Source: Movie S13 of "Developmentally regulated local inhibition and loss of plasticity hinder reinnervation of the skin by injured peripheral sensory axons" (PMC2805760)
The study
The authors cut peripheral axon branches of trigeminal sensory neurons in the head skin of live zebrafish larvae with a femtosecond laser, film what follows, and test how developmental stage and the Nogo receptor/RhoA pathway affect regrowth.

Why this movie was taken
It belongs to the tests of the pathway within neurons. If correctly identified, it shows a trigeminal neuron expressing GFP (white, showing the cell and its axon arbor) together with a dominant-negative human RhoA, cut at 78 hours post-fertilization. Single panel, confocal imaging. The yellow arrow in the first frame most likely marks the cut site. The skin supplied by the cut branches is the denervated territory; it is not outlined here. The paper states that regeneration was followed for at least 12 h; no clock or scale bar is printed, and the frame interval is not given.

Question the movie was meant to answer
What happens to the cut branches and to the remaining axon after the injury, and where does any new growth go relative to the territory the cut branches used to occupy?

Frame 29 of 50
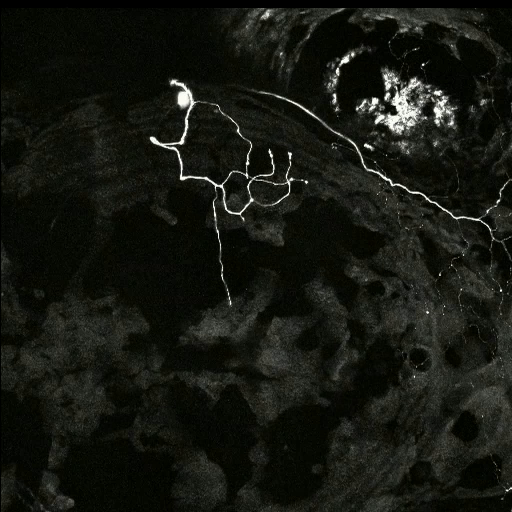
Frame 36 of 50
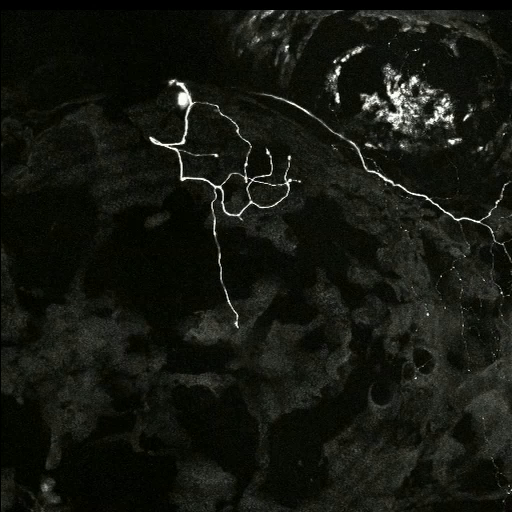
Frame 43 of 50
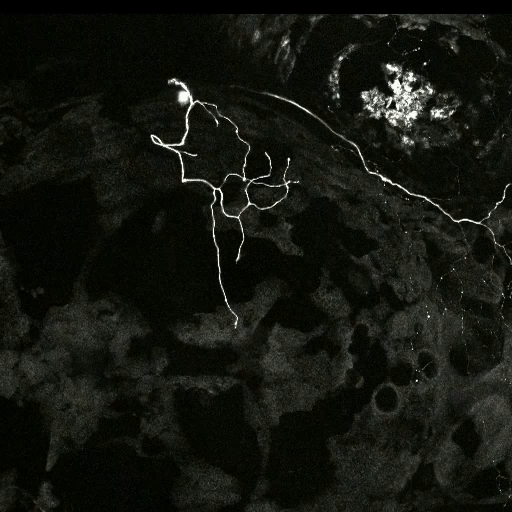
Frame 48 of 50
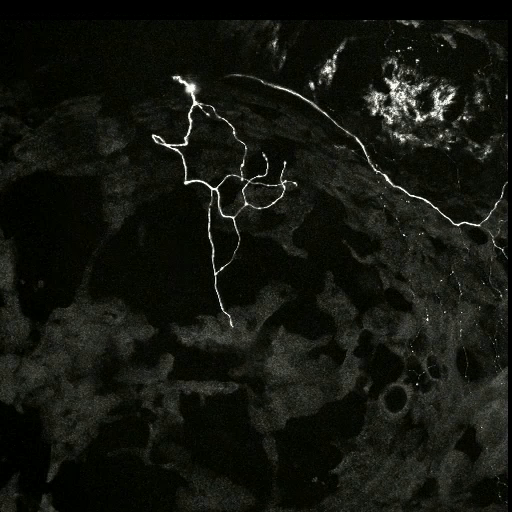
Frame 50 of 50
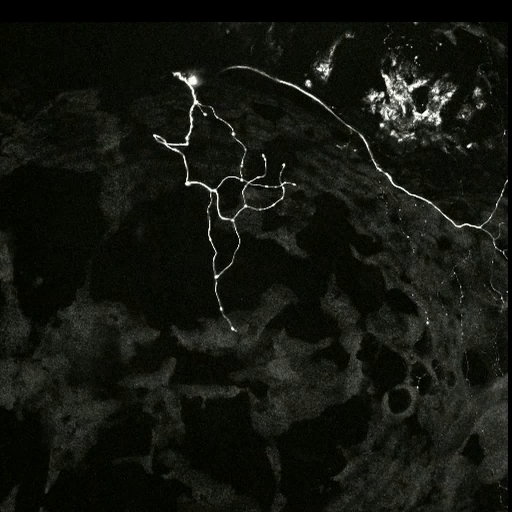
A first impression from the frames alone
Regenerating axon turns onto its sister and ends there, closing a loop within one neuron. Frames: the second regrowing axon runs roughly parallel to the first, pauses, then bends toward it over about two steps (45 to 48). It ends on the shaft without visibly crossing or retreating, and a bright swelling sits at the junction by 50. Knowledge: sensory arbors usually repel themselves and their neighbours. Inference: self-avoidance may be weakened (possibly by dominant-negative RhoA), or the tip may be tracking its sister, adhering to it or even fusing with it. The intact arbor already had crossings, projection can fake contact, and there is no control.

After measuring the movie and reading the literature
Regrowing nerve branch meets its sister and stops
In one film, one regrowing branch of a cut skin nerve cell reaches another regrown branch of the same cell and stays against it for the last three frames; similar self-contacts exist in the uncut part of this cell and one forms in a control film, so nothing unusual is shown.

The tests that would explain this event could not be run: there is no z-stack, nothing after frame 50, and no count of outcomes in control and dominant-negative neurons. What follows is one event in one neuron.

The event itself is there in projection. After the cut, two axons regrow into the denervated skin. The second appears at frames 38-39, comes within 15-18 pixels of the first, and stalls over 43-46. It then bends toward its sister, advances about 13 pixels in each of two frames, and reaches the shaft at frame 48. It is still there at 49 and 50, with nothing on the far side. Frames are not repeated there, though drift and focus change increase after 46.

The bright spot at the contact grows from 1.6 to 2.3 times the shaft, but its absolute brightness lies within the range of the neuron's other crossings and branch points. Overlap or touch would give this. Fusion is not shown, and equal GFP within one cell would hide it.

Is it unusual for a tip not to be repelled? In zebrafish skin, contact usually ends in retraction or turning. Yet the spared arbor of this neuron holds two crossings and a bulbed branch end on a sister from just after the cut to the end. So regrowth is not required for such contact. Those contacts say nothing against a role for RhoA, since the whole neuron carries the transgene. On that point there is one control look-alike: a branch closes a loop between frames 9 and 10 that lasts to frame 31. That movie labels several cells, but the authors' tracing puts a small ring there in one arbor. A 54 hpf injured axon also carries a traced self-loop. On the other side, none of five other movies shows the exact event, and three show no clear self-contact in the frames sampled.

The source paper does not mention the contact. Figure 4C is this neuron, supporting the S13 identification, but draws the second axon ending free. It resembles frames 42-43. If that is the 12-hour point, frames are about 20 minutes apart and contact was watched for about 40 minutes, an inference. The published wild-type retraction took up to 30 minutes, so later retraction remains possible.

The nearest opened paper, on KLC4, already describes self-contact and its failure in fish skin axons. What is left is one filmed instance during regrowth. My reading is ordinary self-contact, possibly transient, with depth overlap not excluded. RhoA, attraction and fusion remain untested.

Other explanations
1. Projection overlap at different depths, no true contact (about 20%). For: no z data; crossings of equal brightness exist. Against: nothing beyond the shaft in 3 frames, thin skin layer.
2. Dominant-negative RhoA weakened self-repulsion (about 8%). For: DN constructs raised entry into former territory; the many spared self-contacts here are in a DN neuron; no clear self-contact in files 09 and 13. Against: one control look-alike, closed contours in the control tracing. Untested: rates.
3. Active attraction to or tracking of the sister (about 5%). For: the bend toward it at 46-48. Against: a hooked pre-cut branch lay nearby, so old tracks could guide it (registration approximate); a single turn shows no attraction.
4. Membrane fusion (about 2%). For: the spot brightens. Against: brightness is ordinary for crossings, no step in the shaft, but equal cytosolic GFP within one cell would hide fusion, so this is untested.
Later retraction is part of the best explanation, not a separate rival: wild-type contact resolved within 30 min in the published example.

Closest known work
PMC9596160 (opened at passages), nearest: zebrafish Rohon-Beard peripheral axons. Wild-type self or non-self contact usually ends in retraction or turning; fasciculation is rare; klc4 mutants often self-fasciculate. Same: skin sensory axons, failure to repel a sister. Differs: development, running alongside, another gene. Left as new: only one filmed instance during regrowth, end-on, three frames.
PMC2805760 (source, opened): same neuron, contact not mentioned.
Sagasti et al. 2005 and Liu and Halloran 2005: not opened, known through a check for contact repulsion.
PMC7255867, PMC8989329 (titles and openings only): C. elegans regrowing neurites reconnect to or fuse with the severed part; no fusion evidence here.
PMC4169376, PMC6605669 (openings only): sister self-avoidance in C. elegans PVD dendrites.
PMC3101194 (opened by keyword): zebrafish skin axon regeneration; nothing similar in the passages returned.

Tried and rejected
Counting closed loops by threshold across frames: unstable, discarded. Brightness step in the shaft as a fusion sign: none, weak test in principle. Bright swelling as a special structure: rejected, same brightness as ordinary crossings. Retracing of former branches by overlay: proximity only, because the skin moved non-rigidly after the pre-cut still. Splice or repeated frames: only 1-6 repeat. Automatic tip tracking failed in frames 45, 47 and 49.

